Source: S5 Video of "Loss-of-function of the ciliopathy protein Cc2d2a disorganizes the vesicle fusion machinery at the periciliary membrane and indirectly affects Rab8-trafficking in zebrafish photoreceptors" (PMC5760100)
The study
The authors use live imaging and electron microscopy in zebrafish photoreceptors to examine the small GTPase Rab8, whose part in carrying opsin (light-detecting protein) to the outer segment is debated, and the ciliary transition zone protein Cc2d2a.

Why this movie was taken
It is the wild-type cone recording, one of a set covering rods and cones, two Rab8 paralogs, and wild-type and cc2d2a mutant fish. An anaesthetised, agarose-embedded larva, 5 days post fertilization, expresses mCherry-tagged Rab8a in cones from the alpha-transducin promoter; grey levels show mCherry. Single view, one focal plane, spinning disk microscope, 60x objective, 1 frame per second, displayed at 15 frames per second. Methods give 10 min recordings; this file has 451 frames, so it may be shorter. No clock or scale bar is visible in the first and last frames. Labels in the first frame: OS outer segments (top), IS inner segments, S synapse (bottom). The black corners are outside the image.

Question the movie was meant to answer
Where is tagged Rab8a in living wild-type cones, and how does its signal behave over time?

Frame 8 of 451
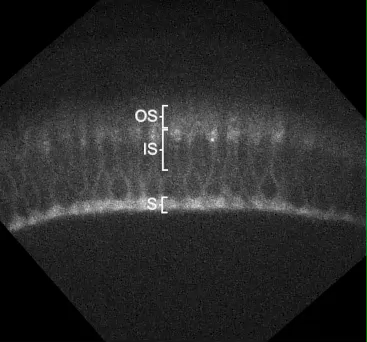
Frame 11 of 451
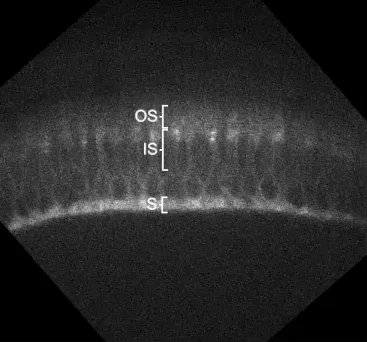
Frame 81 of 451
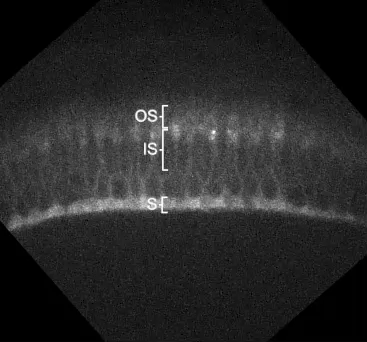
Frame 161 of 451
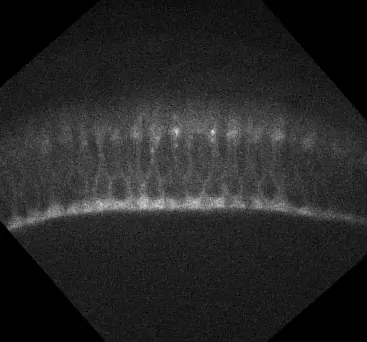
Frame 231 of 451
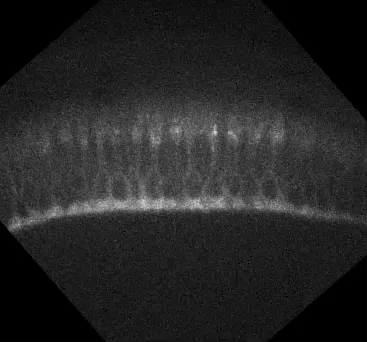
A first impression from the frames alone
One apical Rab8a compartment appears to split into two parts that move in opposite directions. Seen: in the kymograph a single broad band sinks to about frame 136, then forks at about frames 140-148. One faint branch climbs to about the outer-segment border within roughly 15 s, and a clearer branch runs toward the cell body until about frame 181. The notes treat these as two separate events, but they start at nearly the same time and level. Inference: a Rab8a-bearing membrane divided, and its parts were pulled by opposite motors, one toward the cilium and one away. That would make the compartment a sorting station rather than a carrier. Two unresolved puncta that simply separated, or an overlapping cell, would look the same.

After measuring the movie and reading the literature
Rab8 spots in cones repeatedly part and meet
In a living zebrafish cone, one bright Rab8a spot becomes two that move apart along the cell and come close again within a minute, and since such partings and meetings are about equally common across the cones of this movie, it looks more like several spots passing or touching than one compartment sorting its contents to two destinations.

Three tests matter most and none settles the case. Depth cannot be tested in one plane. Brightness conservation agrees with division but the box holds other spots. The Rab3aa control, which should be free of the behaviour, shows it in 3 of 3 columns counted.

The fork itself is real. In a three-pixel column, one main peak sinks to y 143-145, returns to y 140 by frame 142, and is two peaks by frame 152, spreading to y 127-131 and y 155. The tissue is still and no frames repeat. The descending branch is strong; the rise of the upper one is faint, equalled by 4% of searches elsewhere, and a weak peak already sat at its end point before the fork.

The first reader took this as one compartment dividing into parts bound for opposite ends. The later record speaks against the destinations: the lower spot turns back, the upper one sinks, and the pair closes and opens again up to frame 312. Across this movie, 12 of 18 cone columns show such events, 15 partings and 19 meetings, against none in 18 displaced columns and one event in shuffled frames. Rab8a rods in S2 (10 of 10 columns, 19 and 21) and Rab8ba rods in S6 (12 of 20, 20 and 16) are similar. S4 gave none, but there the detector missed events visible by eye, so it does not count. S1 was unclear by eye; mutants were not opened.

Near balance of partings and meetings suits spots that shuffle along a shared track and pass or touch (about 65%). Division is not excluded (about 22%): with width left free, the earlier spot fits as one body hardly wider than the lone lower spot, though a fixed-width fit prefers two bodies 3.5-4.5 px apart. Overlap in depth takes the remaining 13%. Motors, sorting and fusion are untested.

The paper measures the shuffling, including wt Rab8a cones, but its tracker treated objects as not divisible, and no passage or figure seen describes parting or meeting. Its electron microscopy reads Rab8 signal as likely clusters of vesicular structures. Kiss-and-run and motor-assisted scission are known elsewhere. What is left is a count of apparent partings and meetings in these recordings, not specific to Rab8 on the present control. Fast volume imaging with photoconversion would separate touching from dividing.

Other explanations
1. True division of one Rab8a compartment, perhaps reversible: about 22%. For: narrow parent, common starting point, fitted areas about 200 (150-260) before against 72 + 163 at frame 152 and 63 + 140 at frame 155. Against: wide errors, other spots in the box, a weak peak already at the upper position, balance of partings and meetings.
2. Overlap with another cell or change of focus: about 13%. For: one plane, crowded label, a second structure at x 157-159, wide profiles at frames 140-146. Against: both branches stay at x 151-153 and the tissue is still. Cannot be excluded without depth.
3. Noise, drift or display for the fork as a whole: under 1%. The climbing rise alone is weaker: the upper spot could be the earlier weak one brightening.
4. Sorting station pulled by opposite motors: unsupported. No motor, cargo or destination marker; the lower part returns and the upper one sinks again.

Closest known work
Nearest: PMC5760100 (opened, source): same spots and shuffling; left as new is only a count of partings and meetings in its movies.
PMC3555742 (opened, abstract of the earlier work): complex, highly dynamic Rab8 puncta towards the outer segment and synapse in zebrafish photoreceptors; no parting or meeting mentioned.
PMC9359993 (opened, passages): kiss-and-run of Rab5 and Rab11 vesicles with sorting endosomes; similar meet-and-part behaviour, but contact and cargo flow were shown there and not here.
PMC4021352 (opened, passages): opposing motors and carrier scission in mammalian cells; the proposed mechanism is already known in general.
PMC11980590 (opened, passages): dynamic Rab8a tubules in zebrafish epidermis; different cell.
PMC5665954 (abstract only): Rab6 carrier fission at the Golgi.

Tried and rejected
Drift, duplicates, bleaching. Brightness conservation: agrees with division but cannot decide; a neighbouring strip varies by several hundred units. S2 encounter brightness: inconclusive, total 6475, 6674, 5793. One- against two-spot fits: depend on whether width is free or fixed. Rab3aa as clean negative: failed, 3 of 3 columns fire. S4 automatic count: zero although events are visible, so not used.

